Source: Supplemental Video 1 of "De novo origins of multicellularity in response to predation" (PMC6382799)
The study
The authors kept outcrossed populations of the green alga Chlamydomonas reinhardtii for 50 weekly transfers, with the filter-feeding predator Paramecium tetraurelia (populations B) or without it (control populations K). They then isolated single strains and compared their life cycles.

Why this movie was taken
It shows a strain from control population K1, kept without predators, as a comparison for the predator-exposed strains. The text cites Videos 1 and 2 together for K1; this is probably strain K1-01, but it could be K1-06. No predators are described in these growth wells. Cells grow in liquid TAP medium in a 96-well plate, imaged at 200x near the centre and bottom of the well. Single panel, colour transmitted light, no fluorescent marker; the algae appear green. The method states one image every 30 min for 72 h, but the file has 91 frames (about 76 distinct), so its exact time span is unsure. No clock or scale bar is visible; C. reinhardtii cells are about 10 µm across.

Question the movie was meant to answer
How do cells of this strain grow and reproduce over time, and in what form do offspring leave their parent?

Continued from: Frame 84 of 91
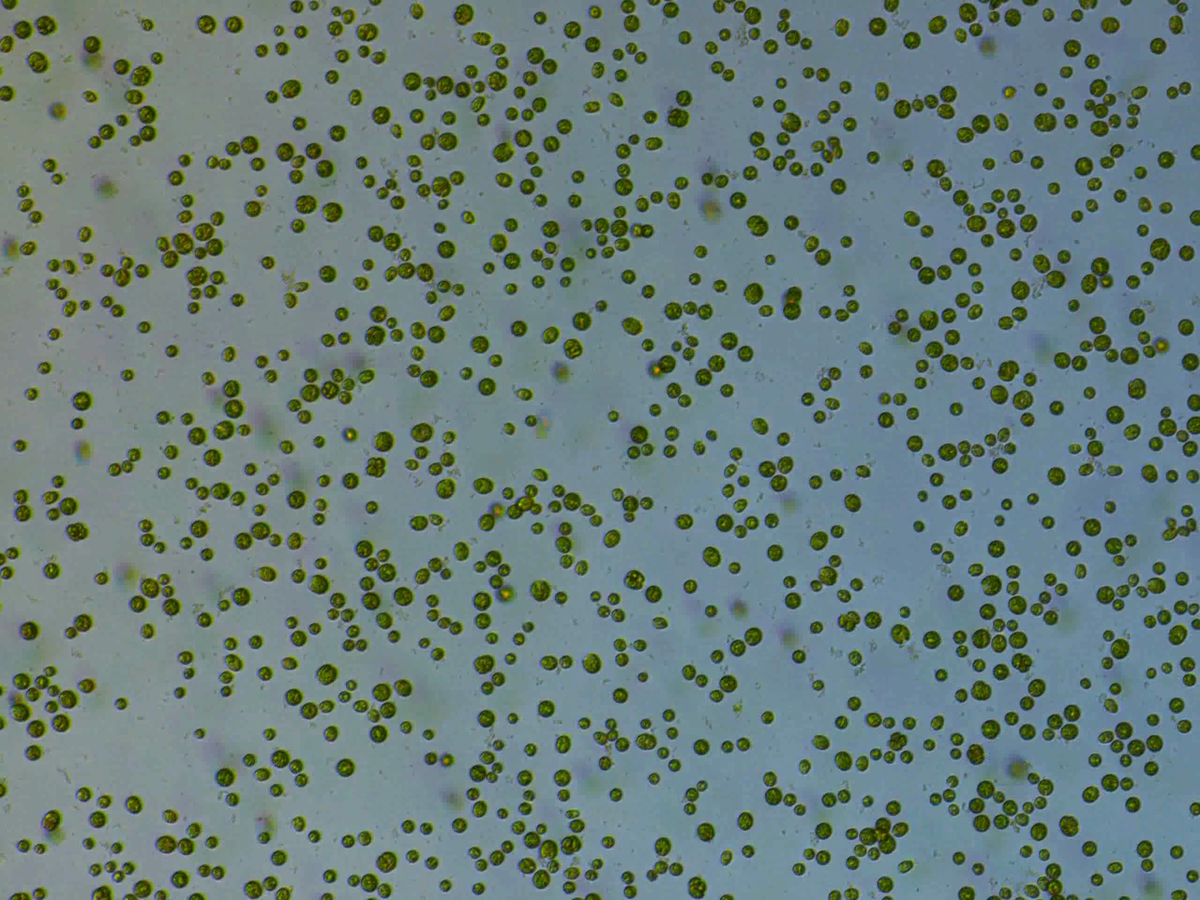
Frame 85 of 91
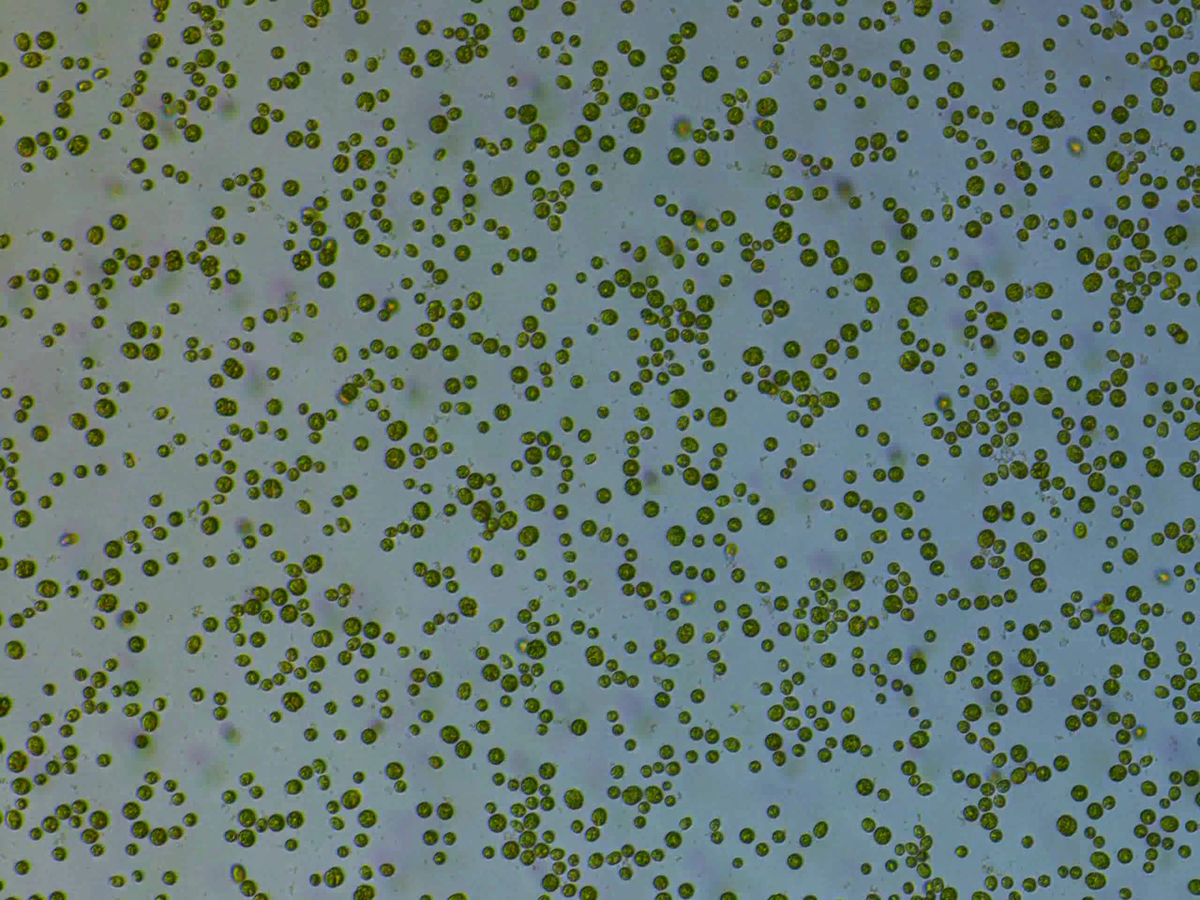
More cells now rest on the well floor, about 1,360 against about 1,100 one interval ago, a second sharp rise in a row. Division on the floor cannot be separated from arrival for any one cell: large, already grown cells are among the newcomers, and almost none can be matched to earlier positions. Settling or swimming in probably contributes most, because cells of all sizes increase together and the small ones stay near an eighth of the total.

Multiple fission continues. One compact body in the right half, beside a clump of pale fragments, is notched into several lobes, and another right of centre sits lobed among small ovals. The fragments could include shed mother walls, but debris is equally possible. The cleaving bodies seen in the lower right one interval ago are no longer recognisable, so their hatching was not captured. The denser gatherings again mix large and small cells, unlike single broods, and single cells still predominate.

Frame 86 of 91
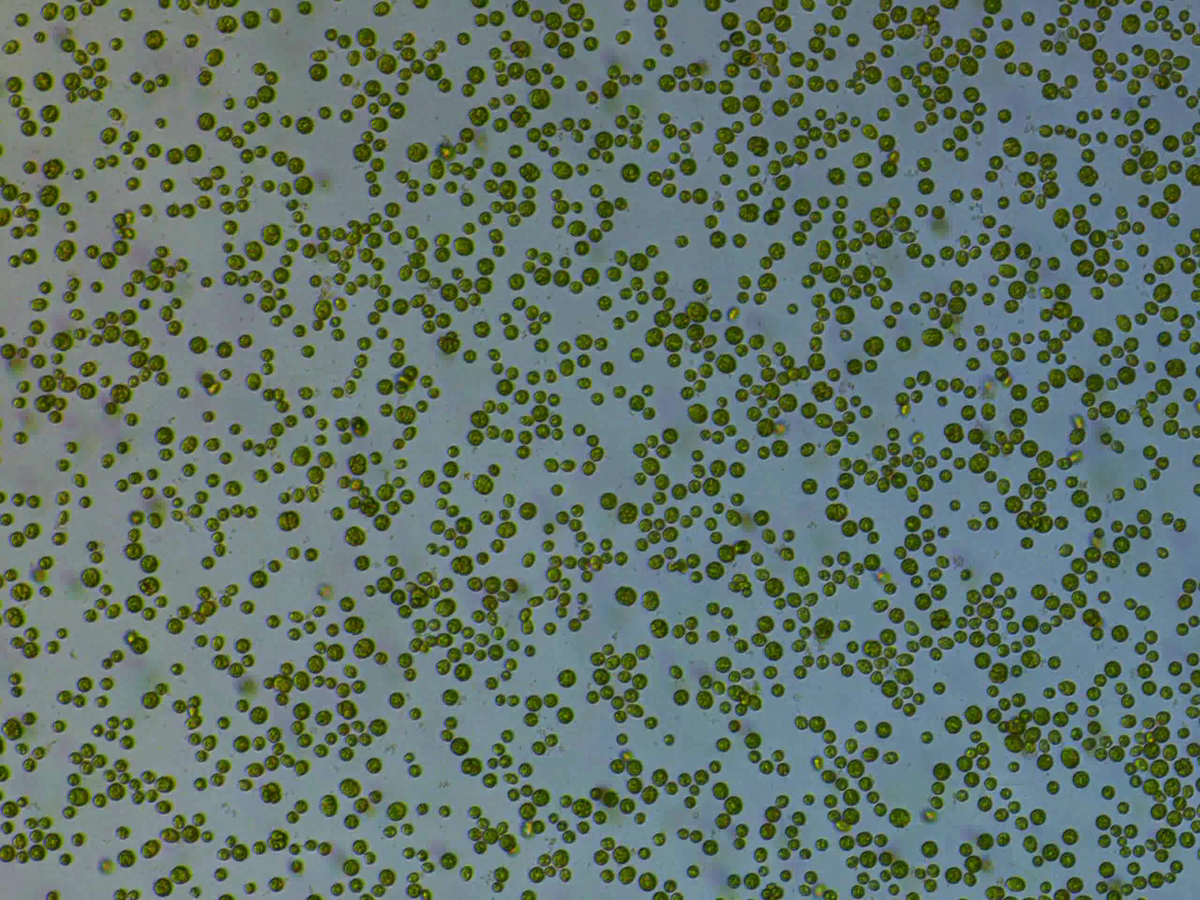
The floor population has jumped again, from about 1,360 to about 1,740 cells in one interval, so the rise that quickened two intervals ago is real. Hatching on the floor is unlikely to explain most of it: some 380 extra cells would need more than 120 mothers each releasing four daughters, yet only a handful of lobed bodies were visible one interval ago. Large, grown cells have increased along with small ones, so most newcomers probably settled or swam in from a suspension that division has enriched.

Multiple fission continues among them. In the right half, below mid-height, several bodies are notched into lobes, and one looks two-lobed, either an early cleavage or two touching cells. Almost none can be matched to earlier positions, so where they divided is unknown. Cells now touch more often, but neighbours still differ in size, which fits crowding better than sibling colonies. Single cells remain predominant.

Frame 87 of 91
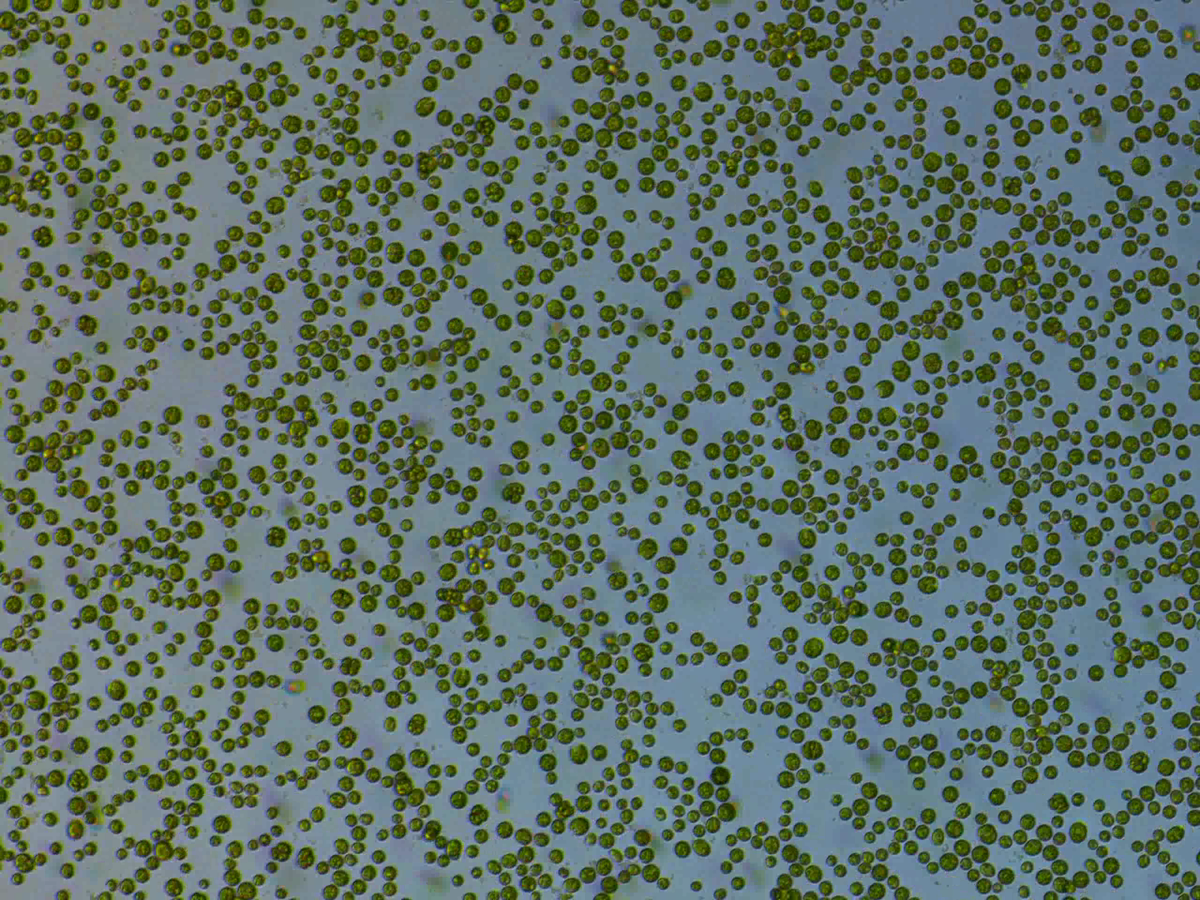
The floor population is still filling quickly, from about 1,740 to about 2,040 cells in one interval. It has risen at every interval since frame 80 and has more than doubled since frame 83, so this is a sustained build-up. As before, too few lobed mothers were in view to supply some 300 new cells, and large and small cells increased together, so settling or swimming down from a dense suspension probably dominates. Reduced swimming in an ageing, crowded culture could contribute, but almost no cell can be matched to its earlier position, so lasting immobility is still unsupported for most.

Multiple fission continues. In the lower right, several bodies are notched into lobes, and a large one shows a single cleft, which suits a first cleavage or two touching cells. Hatching is not captured. The cells lie mostly in one layer, and touching neighbours usually differ in size, so crowding explains their contacts better than retained siblings. Single cells remain the main form, with no large colony.

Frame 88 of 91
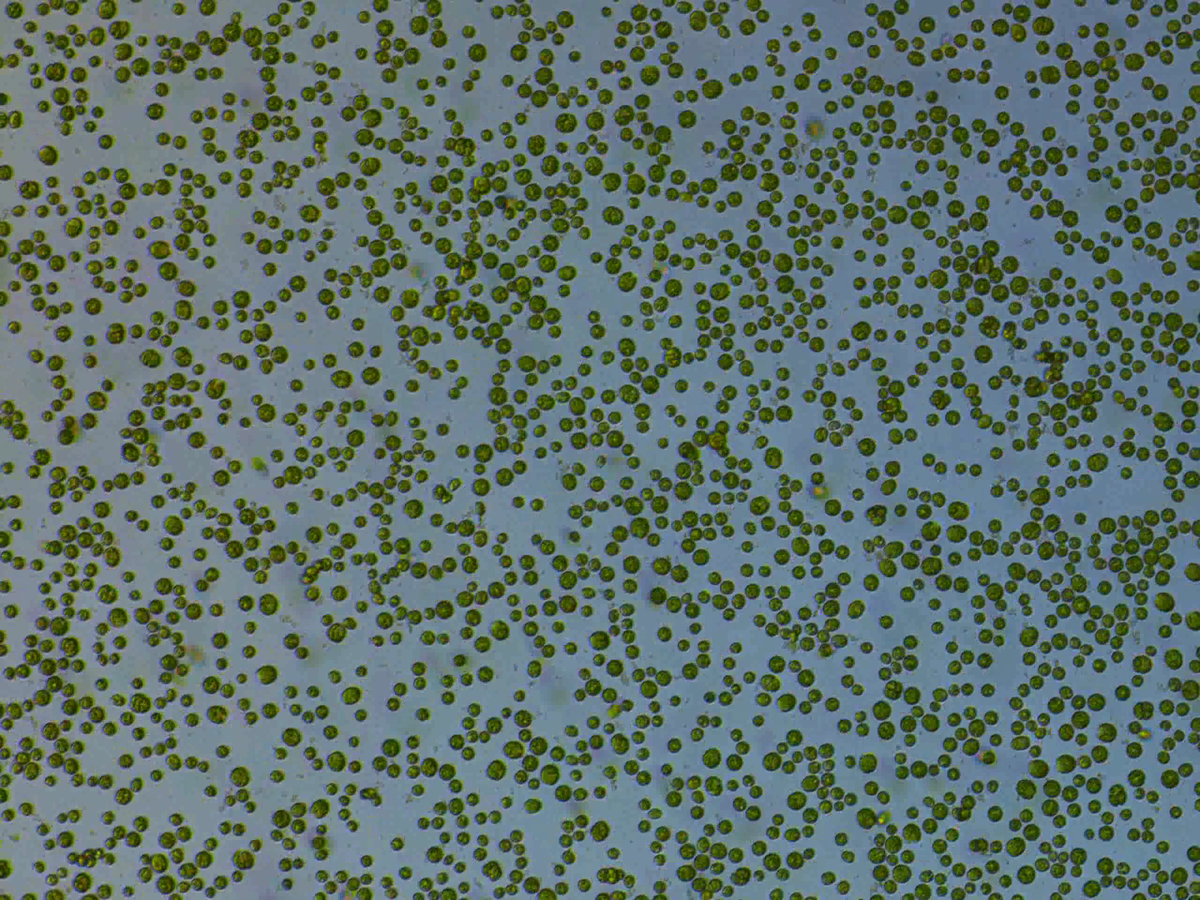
The floor population has stopped its run of rises: about 1,970 cells are in view, level with or slightly below one interval ago, and the left side is a little thinner. Arrivals and departures are probably closer to balance, though one interval cannot show a ceiling. Open floor remains, so lack of space is not an obvious limit. Almost no cell can be matched to its earlier position, so exchange by motility or medium movement continues and the build-up has not become a fixed sediment. Small cells now make up a larger share, which hints that hatching is catching up with growth.

Multiple fission persists. In the right half, several separate bodies are notched into about four or more lobes, beside large round or oval mothers and many small cells, but their hatching is not captured. One dark, irregular clump near the right edge, with pale fragments around it, could be an unreleased brood or cells caught in debris or shed walls. It is an exception, as single cells still dominate.

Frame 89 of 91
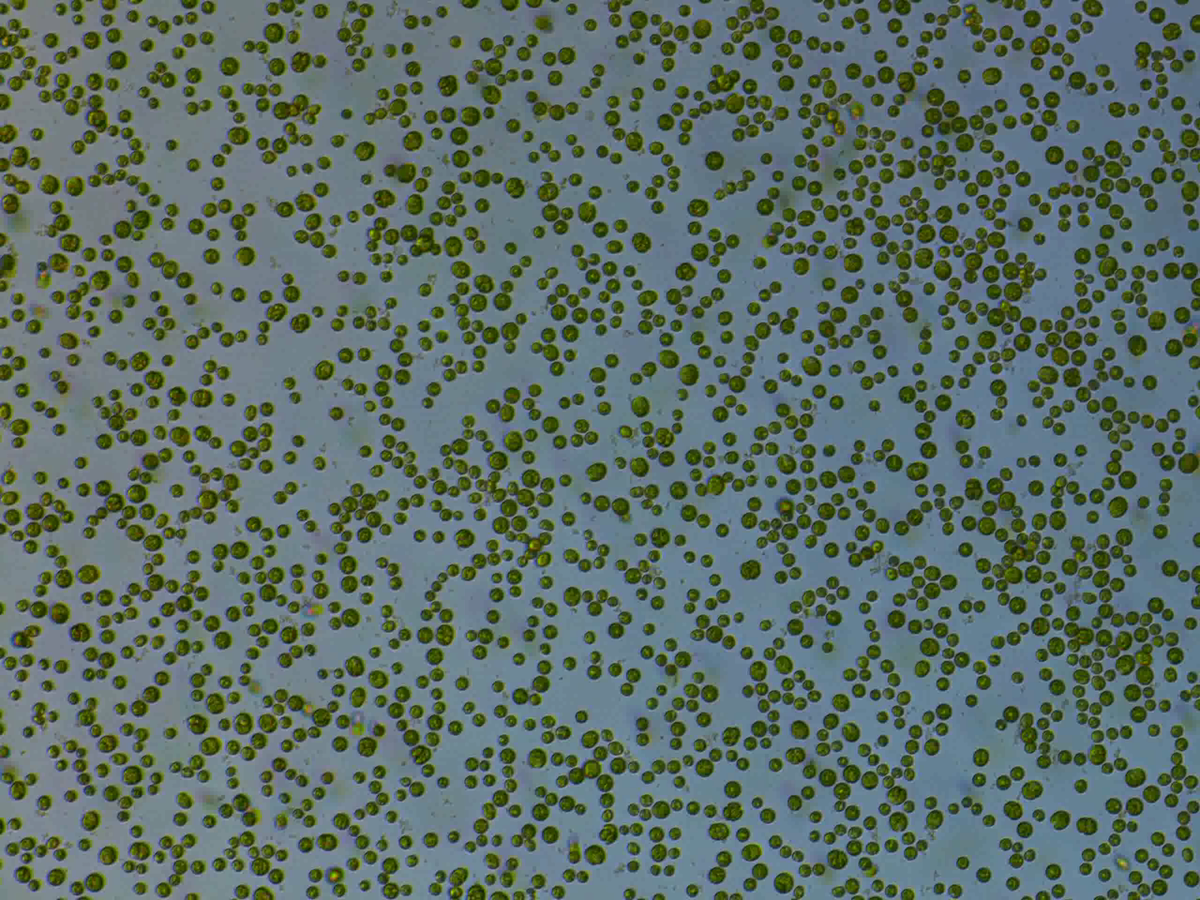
The floor population holds at about 1,940 cells for a second interval without a clear rise, which supports a rough balance between arrivals and departures. It does not show that division has stopped. Almost no cell can be matched to its earlier position, and the denser gatherings now lie in other places, so even this crowded layer remains mobile. Swimming, gliding and medium movement could all contribute.

The dark clump near the right edge is no longer recognisable. It was therefore not anchored there, but it could have broken up or moved away intact.

Multiple fission continues: in the right half, one compact body beside a large round cell is notched into about four lobes, and at least two others look lobed or partitioned. They lie among undivided large cells and many small, sometimes paler ones, consistent with asynchronous growth, cleavage and hatching, although no release is captured. Touching neighbours still differ in size, and single cells predominate, with no large sibling colony.

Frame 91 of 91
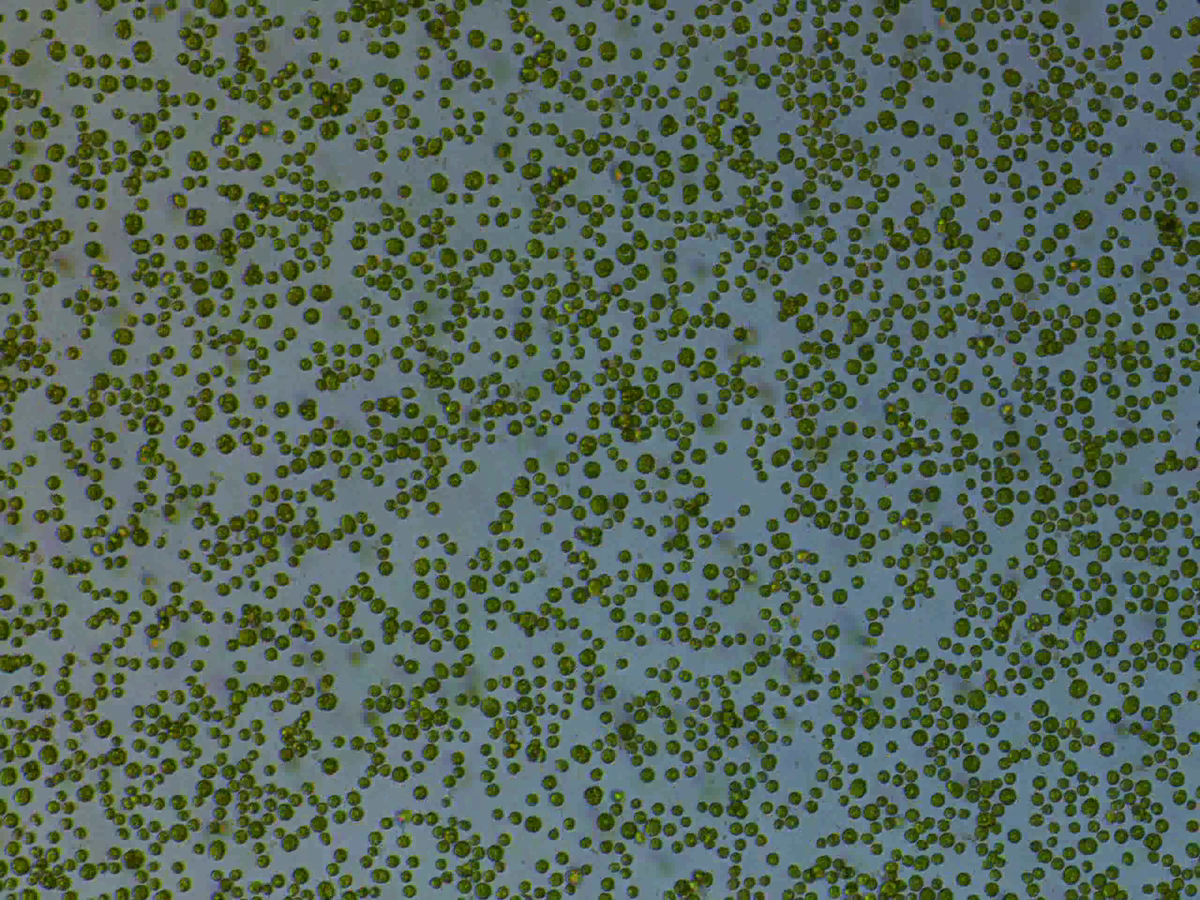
The floor population is only slightly denser, from about 1,940 to about 2,130 cells over two intervals, so the rough balance inferred at frames 88-89 largely holds. Its make-up is changing more clearly: the smallest cells have risen from about 17% to 22%, while large round mothers have not increased. Hatching is therefore probably outpacing growth, with daughters arriving on the floor from the medium or from mothers in view. Few lobed mothers could be seen and almost no cell can be matched between frames, so their origin is not shown.

One large upper-right cell is an exception to this turnover. It has held its place since about frame 61 and has enlarged to well over twice its starting volume without visibly dividing, more slowly than settled cells grew early on, as expected in a crowded well. Some mothers still look lobed or partitioned, although coarse image detail makes this less certain here. Dark clumps near the centre and right edge could be unreleased broods or cells stuck in debris.

Across the movie, this strain's early sibling groups persisted for a while but then broke up, and later mothers mostly gave way to single cells. No large colony formed even when crowded, so offspring leave mainly as single cells, sometimes after delayed separation.

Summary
This *Chlamydomonas reinhardtii* strain grows as single cells that enlarge, cleave by multiple fission and then separate. The file's timing is uncertain, so I give frame numbers; at 30 min per frame, frame 91 would be about 45 h.

At frame 1, four solitary cells and two sibling groups rest on the well floor. The solitary cells are first cleft at about frames 6-10. The original groups grow and divide while attached, and break up at frames 17-21, except for one brood of the bottom group. Released cells settle, grow and divide by frame 33, and most of these mothers have emptied by frame 39. Later mothers disappear from their sites one by one at frames 49-55.

Cells in view rise to nearly 190 at frame 57, about 650 at frame 66 and 850 at frame 78, dip to 750 at frame 80, then climb to about 2,040 at frame 87 and level off near 2,000-2,100. From about frame 63, settling or swimming in from above probably outweighs division on the floor in the fastest rises. Lobed mothers persist among growing and small cells, but few cells can be tracked.

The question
The movie answers this partly. Cells grow in place, about threefold in volume in one tracked case, become lobed and give rise mainly to single offspring. Frames 17-21 show attached groups loosening into separate cells, frames 36-39 show three attached mothers cleaving and dispersing, and frames 45-48 show the bottom fragment's mothers opening into rosettes of small cells that then leave. Frames 49-55 show lobed mothers vanishing about one frame after their outline becomes lobed, but not the release itself.

Attachment is sometimes prolonged: the bottom fragment stayed grouped and divided before dispersing at frames 45-48. Some groups move intact, since two large lobed groups came and went near the right edge at frames 36-38. After about frame 63, high turnover prevents tracing offspring to parents. No large colony forms, even at frame 91, whereas Supplemental Video 5 of the same paper builds anchored clumps of many cells. Daughter numbers and division rate cannot be measured reliably.

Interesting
1. The founding sibling groups stayed attached longer than most later broods. Inoculation stress, or a lag in making or responding to the hatching protease sporangin, could delay separation; in other work, daughters lacking flagella, which carry sporangin, fail to hatch on time [PMC5607191]. I am moderately sure of the difference, but few founders were seen. Test: image many wells at 1-min intervals, stain walls, and add sporangin-containing hatching medium.

2. Attached siblings grew and divided again, each as its own mother, and neighbouring mothers released their broods at about the same time (frames 36-39). Attachment therefore does not block the cell cycle; shared timing could reflect common age or diffusing sporangin. I am confident about growth, but unsure about coupling. Test: track lineages in microfluidic traps with and without flow.

3. The floor population more than doubled over frames 83-87, from about 900 to 2,040 cells, with too few lobed mothers visible to supply them. Beforehand, large cells rose from about 5% at frame 72 to 28% at frame 83; afterwards they fell to about 16% as small cells became commoner. Net settling plus a loosely shared round of growth and hatching would explain both, but size-dependent settling could too. I am fairly sure of net arrival, but not its cause. Test: image the full well depth, vary light, and compare flagella-less mutants with passive beads.

